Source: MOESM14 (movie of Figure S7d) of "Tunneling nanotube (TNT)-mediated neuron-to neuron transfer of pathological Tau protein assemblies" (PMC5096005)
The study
The authors use mouse neuronal CAD cells and rat primary cortical neurons to study tunneling nanotubes (TNTs), thin actin-containing, tubulin-negative bridges between cells, and their relation to the protein Tau.

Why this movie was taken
It is one of two primary-neuron movies with the same caption. Neurons from 17-18-day rat embryos were infected at day 7 in culture with a lentivirus encoding GFP-actin. 48 h later they were given 1 µM human Tau (1N4R) fibrils labelled with ATTO 568 for 6 h, then rinsed and filmed live on a spinning disk confocal (63x oil lens, one focal plane). The paper shows actin in red and fibrils in green, but this file is a single greyscale panel; which channel it shows is not stated. 31 frames. A related figure series was taken every 6 s for 51 min; the interval here is unsure. No clock or scale bar is visible in the frames shown.

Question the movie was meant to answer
How does the labelled signal along the thin connections between neurons behave over time?

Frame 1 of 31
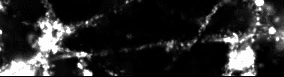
These are embryonic rat cortical neurons, about nine days in culture, whose cell bodies send out axons and dendrites that meet and cross. Neurites are built around microtubules, with actin beneath the membrane and concentrated in spines, growth cones and filopodia. A tunneling nanotube would instead be a thin, actin-filled, tubulin-free bridge joining two cells. The neurons have had six hours with Tau fibrils; in other work, aggregated Tau binds heparan sulfate proteoglycans on the cell surface and is then taken up by macropinocytosis (PMC11710292). The experiment asks whether labelled material then moves along the thin connections between cells.

The signal here is the ATTO 568 Tau fibrils: it matches the fibril label, not GFP-actin, in the companion two-colour movie of the same field. Two masses, probably cell bodies loaded or coated with fibrils, are linked by a long, slender process carrying fibril beads and a denser cluster partway along. In the companion movie a thin GFP-actin strand follows this process and runs on into the right-hand cell's segment, while the side branch is rich in fibrils but poor in GFP-actin, so it is probably a crossing neurite from another cell. Without a tubulin marker, the link could be a nanotube or a thin neurite, and fibrils could lie inside it or on its surface. One frame cannot show transport.

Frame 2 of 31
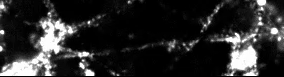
The neurons held their arrangement over this interval. The whole field shifts slightly together, as expected from stage or dish drift, so that displacement is not transport. Relative to the cells, the dense fibril cluster partway along the connecting process stays put. Two short-lived changes stand out nearby: a small bead just beyond the tip of the right-hand cell's segment is gone, while the tip itself is brighter, and extra beads show beside the cluster. One fibril particle may have rocked back to the tip, or two may have changed focus; neither is followed along the process. Cargo on microtubule motors often moves around a micrometre per second in other neurons, but it also pauses for long periods, so one interval of unsure length cannot separate anchored from paused fibrils.

Signal weakens where the side branch meets the process. With a single focal plane, the neurite probably dipped slightly out of focus there; a break or real loss of label is less likely.

Beside the right-hand cell, a smooth hooked structure and a neighbouring rod keep their shape. They could be protrusions loaded with fibrils or elongated fibril clumps on the surface.

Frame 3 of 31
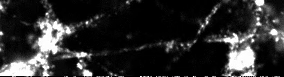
The neurons keep their wiring and no fibril bead clearly travels between them. Once the further shared drift is discounted, the cluster partway along the connecting process remains in place, as do the hook and rod beside the right-hand cell. A small bead near the tip of the right-hand cell's segment, on the side facing the long process, also stays almost where it was. Over this short time it could be anchored or paused. The extra signal that had appeared beside the midway cluster fades again, which brief focus changes or fibrils passing through could explain.

The side branch can now be followed as a beaded strand almost down to the long process, where its signal was weak before. This quick return supports the earlier reading that the neurite had dipped out of focus, rather than broken or lost label. A weak stretch persists between this meeting point and the right-hand cell's segment. Few fibrils sit there, but the GFP-actin strand of the companion movie spans it, so the weak stretch is a gap in fibril label rather than in the connection.

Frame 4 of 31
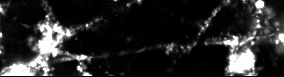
The neurons keep their connecting processes, and the clearest displacement appears beyond the right-hand cell, not along the long process. A strongly labelled fibril clump there lies farther from the cell body than before, while the beaded strand beside it barely shifts, so shared drift cannot explain it. If this is the same clump, it could be a cargo-filled swelling, a motile process tip, or loosely attached fibril material dragged by the medium. One step cannot tell these apart, nor rule out one clump leaving focus as another enters. A thin strand now shows more clearly running toward it, probably a neurite coming into focus, but the clump is not shown travelling along it.

On the other side of that cell, the small bead at the tip of its segment edges slightly outward, toward the gap before the long process. The step is barely above the uncertainty, but it points along the connection. The long process still holds its midway cluster, and the unlabelled pocket and nearby beads of the left-hand mass persist. Most fibril material therefore remains anchored or paused, and no transfer between cells is visible.

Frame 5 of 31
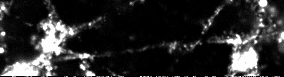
The right-hand neuron lets a fibril bead go out along the connection. The small bead at the tip of its segment now lies inside the weak stretch, almost on the near end of the long process, and the tip it came from is dimmer. This is probably one Tau particle moving from the right-hand cell's segment toward the left-hand mass, along the path that the GFP-actin strand follows in the companion movie. The fixed beads on either side move only with the shared drift, so the step belongs to this particle. Motor-driven transport inside the process, or movement along its surface, could produce it; a single step could also be one bead fading as another appears.

The midway cluster and the patches in the thin stretch beyond it stay in place. The hook beside the right-hand cell, blunter in the last frame, is again smooth and curved, which a small focus change would explain.

The side branch has again weakened just above the long process, as a neurite crossing near the edge of focus would. The displaced clump beyond the right-hand cell now touches the field edge, so its further movement is hard to judge.

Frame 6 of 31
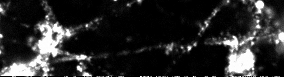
The fibril bead that left the right-hand cell's segment now sits on the near end of the long process. It advances only a little over this interval, but the next fixed bead in its path flares strongly, so either the particle has partly reached it or a second particle is running just ahead. Both readings put mobile Tau fibrils on the process itself, heading toward the midway cluster, which stays where it was.

At the base of the hook beside the right-hand cell, a spot that sat separately below it is now joined to it by a short labelled stalk, and the nearby rod resolves into two beads. Neither has shifted relative to its neighbours, so fibril clumps tilting slightly into focus explain both better than growth of a protrusion.

The side branch is again faintly continuous down to the long process, supporting focus variation over a break. The moving bead, however, came across from the right-hand cell's segment rather than down this branch, so the process and the segment appear to share a path even though the fibril label between them is sparse.

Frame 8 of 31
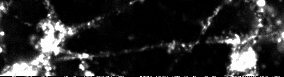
The fibril bead keeps moving along the long process toward the midway cluster. The flare near the meeting point with the side branch subsides, and a bright spot now overlies the next fixed bead closer to the cluster. The fixed beads themselves keep their distance from the cluster once shared drift is removed, and each brightens only briefly, in order along the process. That order is what a particle passing over stationary fibril deposits would produce; independent flickers would have to happen by chance in the right sequence. The movement is faster than in the previous interval, so the particle runs and slows, as motor-driven cargo often does in other neurons.

The labelled stalk at the base of the hook has weakened again, so the earlier joining was probably a fluctuation. The hook itself persists.

In the left-hand mass, the unlabelled pocket holds its shape, and a small dark speck in the saturated interior has become a narrow slit. That may reflect slight remodelling or packing of fibril material, but saturation makes even a small dimming look like a new gap.

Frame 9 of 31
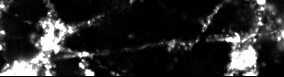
The fibril bead slows as it comes up to the midway cluster. The spot that had lit up the nearest fixed bead is dimmer and has edged only slightly off it toward the cluster, leaving that deposit near its usual brightness. The particle has probably dropped back to a slow creep, perhaps because its path is crowded: in the companion movie, round actin-rich bodies surround this cluster. A loss of focus could account for the dimming, but the other beads around it barely change.

In the left-hand mass, the dark slit has partly closed to a speck while the unlabelled pocket persists, so slight remodelling there is less likely: the slit was probably near-threshold flicker at saturation.

A faint beaded strand now appears below the left part of the long process. Shared drift brings some of it into view and focus probably the rest; a single appearance does not show a neurite or nanotube growing.

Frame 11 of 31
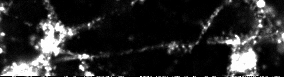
The fibril bead reaches the edge of the midway cluster. Over two frames it moves a short way past the last fixed bead and settles against the cluster's near side, where it forms an extra spot that was not there before. The cluster and the neighbouring fixed beads hold their places, so this is a slow approach by one particle rather than a shift of the whole group. It may be docking, or only slowing where other material crowds the process.

The long process and the side branch are now joined by an unbroken strand of fibril signal, while the stretch toward the right-hand cell's segment stays dark. Continuity has returned several times along the same path, so a fixed neurite moving in and out of focus fits better than regrowth. Fibril signal alone suggests that the process bends into this branch, but the bead arrived from the right-hand cell's segment, so the branch probably touches or crosses it here.

In the thin stretch beyond the cluster, a short patch has its peak slightly nearer the cluster, a change too small and diffuse to call transport. The faint strand below the process still gives no evidence of growth.

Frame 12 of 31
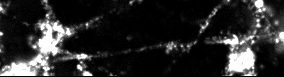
The fibril bead has stopped at the near edge of the midway cluster. It keeps its position once shared drift is removed and becomes brighter, so it is held there rather than lost; it may lie better in focus, or have gathered with other fibrils at this crowded site. A pause after a run is common for cargo on motors in other neurons, and transient binding to a surface would look the same. Elsewhere on the process the fibril deposits stay put, including the patch in the thin stretch beyond the cluster.

Beside the right-hand cell, the hook keeps its base and curve while its tip looks slightly slimmer, and the strand next to the nearby rod changes from nearly smooth to more beaded with its main spots keeping their spacing. A small focus change is enough to explain both.

The side branch still meets the long process, though more faintly, and the dark stretch before the right-hand cell's segment remains. Faint beads below the long process are still visible near the field edge.

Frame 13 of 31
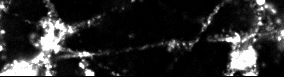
The fibril bead stays parked against the near side of the midway cluster, slightly dimmer but in the same place, so its pause now spans several frames. The cluster, the patchy thin stretch to its left and the hook beside the right-hand cell all shift together with the drift, and no other bead moves along the process.

The left-hand mass keeps its unlabelled pocket and the narrow slit below it, while a small notch opens at its upper left edge and a speck appears beside the pocket. The surrounding outline barely changes, so these are probably dim spots dropping just below saturation rather than material leaving.

Near this mass, the long process has two roots, one from the mass and one running beneath it, which converge at a strongly labelled fibril cluster. Both hold their paths across the two frames. Two neurites may be bundling there, or one may be forking; a single unbranched nanotube springing from the mass is a less natural reading, though without a tubulin marker it cannot be excluded for the thin stretch beyond.

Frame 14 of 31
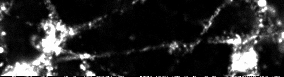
The fibril bead remains parked at the near edge of the midway cluster, again bright, while the rest of the fibril label moves only with the shared drift. It has now held one place for several frames, so the particle is firmly paused or has bound there. On the upper root leaving the left-hand mass, a small bead keeps its distance from the mass once drift is removed, so it too is anchored or paused rather than entering the long process. The lower root is fainter but follows the same path, which fits slight focus change better than loss of material.

Within the left-hand mass, the pocket, slit, speck and upper-left notch all recur in the same arrangement. The slit and notch are therefore probably fixed, dimmer gaps between packed material, whose apparent width varies near saturation. Such stability suits compact fibril clumps on or in a cell, although saturation hides how they are packed.

The dark stretch before the right-hand cell's segment persists.

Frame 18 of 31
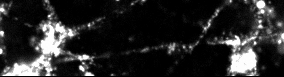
The fibril bead ends its pause and crosses the midway cluster into the thin stretch of the long process. It leaves the near side of the cluster, shows on the far side one frame later, goes on to a normally dim part of the process, and by the end of the interval lights up the strong patch left of the cluster. Its steps are much longer than during the approach, while the cluster and the fixed deposits stay in place. One particle resuming a run toward the left-hand mass explains this best, although crowding in the cluster hides the crossing itself and the identity of the bead there is inferred. Motors inside the process could carry it; if the bridge is a nanotube, these would be expected to work on actin.

Closer to the converging roots, the thin stretch loses signal and stays dim. The root cluster remains strong, so general bleaching is unlikely, and slight defocus is the simplest reason.

The side branch weakens near the long process, then becomes continuous again. Beyond the right-hand cell, the thin strand reaching the neighbouring clump shows more clearly, but it was faintly present earlier, so this is not evidence of a new bridge forming.

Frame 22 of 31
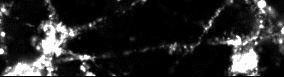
The fibril bead now runs through the thin stretch of the long process toward the left-hand mass. It brightens the strong patch left of the midway cluster, passes to the next patch, is lost for a frame, and then shows as a faint bead well beyond it, near the converging roots. The two patches return toward their usual signal once it has passed, so they are fixed deposits that the particle crosses, not the source of the movement. This is the fastest part of the journey so far, and it keeps one direction against little shared drift, which favours motor-driven transport over diffusion. The faint end point is less certain than the earlier steps, since focus is poor there.

Beyond the right-hand cell, the clump at the field edge also moves: it steps sideways off the line of the thin strand while the bead beside it stays put. Sideways displacement suggests a loosely attached or independently motile fibril clump, rather than cargo travelling along that strand.

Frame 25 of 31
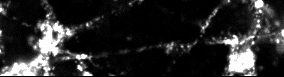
The fibril bead reaches the converging roots beside the left-hand mass. The faint bead in the last part of the thin stretch gives way to a distinct bright spot at the edge of the strongly labelled root cluster, which is gone again a frame later. After that the particle cannot be separated from the saturated cluster; a small excess of signal on the side toward the mass suggests that it has passed through, but this is a guess. The patches in the thin stretch it crossed stay in place and only change shape slightly, so they are fixed fibril deposits.

Arrival at the roots is not yet delivery: the lower root still holds a separate bead that was already there, and nothing is seen entering the left-hand mass.

The clump beyond the right-hand cell slips out of the field while its neighbours stay put, then shows again at the edge as shared drift brings that side inward, now slightly farther from the neighbouring bead. This strengthens the case for a loosely attached or independently motile clump. The side branch weakens just above the long process and partly recovers, as before.

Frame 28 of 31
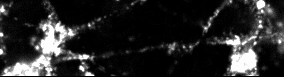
A fibril bead now appears on the lower root, just on the left-hand mass's side of the root cluster. It stands out clearly where the root was dim and creeps slightly toward the mass. Its place and timing fit the particle that reached the root cluster, having passed through it and slowed, but the saturated cluster hides the link. It ends close to the bead already sitting on that root, short of the mass itself.

In the thin stretch left of the midway cluster, the broad patch shrinks to a small bead and keeps its place once shared drift is removed, as a fixed deposit changing in focus would. The beaded branch rising from the left-hand mass toward its far end becomes sharper and more continuous, also probably a focus change.

The clump beyond the right-hand cell leaves the field at once, before any appreciable drift, and does not return even when that side shifts further outward. This supports independent motion, but its destination is unseen. The left-hand mass keeps its pocket, and the dark stretch before the right-hand cell's segment persists.

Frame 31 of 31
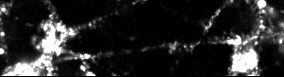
The neurons end the movie with the fibril bead near the left-hand mass but not visibly inside it. On the lower root the recent bead fades into a smoother streak and then shows again at almost the same place, so it has stopped or is moving too little to see. No matching accumulation appears in the mass, whose saturation would hide a small arrival. The thin stretch of the long process briefly looks more continuous, then breaks into patches again, while the midway cluster and the hook move only with the back-and-forth shared drift.

The slit inside the mass reappears along its old line, further evidence of a fixed gap between packed material.

The right-hand cell's segment comes slightly closer to the long process, while the side branch remains faint at the meeting point. Taken together, the movie shows many Tau fibrils anchored along the connection and one mobile bead that travels from the right-hand cell's segment to the roots beside the left-hand mass, with one long pause. Transport along the thin connection is therefore well supported; entry into the receiving cell and the identity of the connection as a nanotube are not shown.

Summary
Cultured cortical neurons extend neurites that branch and cross. They take up Tau fibrils, and tunneling nanotubes could offer an actin-based route between cells (known from other work). The signal here is the ATTO 568 Tau fibrils: it matches the fibril label, not GFP-actin, in the companion two-colour movie of the same field. Two fibril-rich masses, probably cell bodies, are joined by a long thin process. Over 31 frames (about 3 min if the interval is 6 s, which is unsure), most fibril deposits stayed fixed, including the cluster midway along the process. One bead moved. It left the right-hand cell's segment (frames 4–5), approached the midway cluster (frames 6–11), paused there (frames 11–14), crossed the thin stretch (frames 15–22) and reached the converging roots (frame 23). A bead then appeared on the lower root beside the left-hand mass (frames 27–28 and 31). The journey covers about three-quarters of the distance between the two masses. A clump beyond the right-hand cell also moved and left the field by frame 26. Entry of fibrils into the left-hand mass was not visible.

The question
The movie largely answers this. Along the thin connection, most fibril label is stationary, but one bead travels in a single overall direction, from the right-hand cell's segment toward the left-hand mass, in runs and pauses. Fixed deposits brighten in turn as it passes: near the meeting point in frames 5–7, beside the cluster in frames 8–14, and in the thin stretch in frames 18–20. The same frames in shuffled order do not give so consistent a path, and the authors' tracking movie of this footage follows a similar path. The bead is hidden or faint while crossing the cluster, in frames 21–22 and at the roots, so the identity of a single particle throughout is probable rather than certain. The single focal plane and lack of a tubulin marker leave open whether the process is a nanotube or a thin neurite, and whether the bead is inside it or on its surface. Saturation prevents showing delivery.

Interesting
First, the bead stops for several frames at the midway cluster and then makes its longest runs. Round actin-rich bodies surround this cluster in the companion movie and could obstruct or hold cargo (a guess). I am fairly confident of the pause, not of its cause. Faster two-channel imaging with a motor inhibitor or actin-disrupting drug would test it.

Second, the fibril label seems to bend from the long process into the side branch (frames 11 and 18), but the bead came from the right-hand cell's segment, and the GFP-actin strand runs on to that segment. The branch, rich in fibrils but poor in GFP-actin, is probably a crossing neurite. My confidence is moderate. Tubulin staining with three-dimensional imaging, or correlative electron microscopy, would test both this and the nanotube identity.

Third, the clump beyond the right-hand cell moves while its neighbours stay put (frames 3–4 and 18–26). It may be loosely attached fibril material, a motile process tip or a cargo-filled swelling. I am fairly confident of the motion, not of its cause. A wider field, a membrane marker and a surface-fibril quench such as trypan blue would help, and the quench would also show whether the travelling bead is internal.

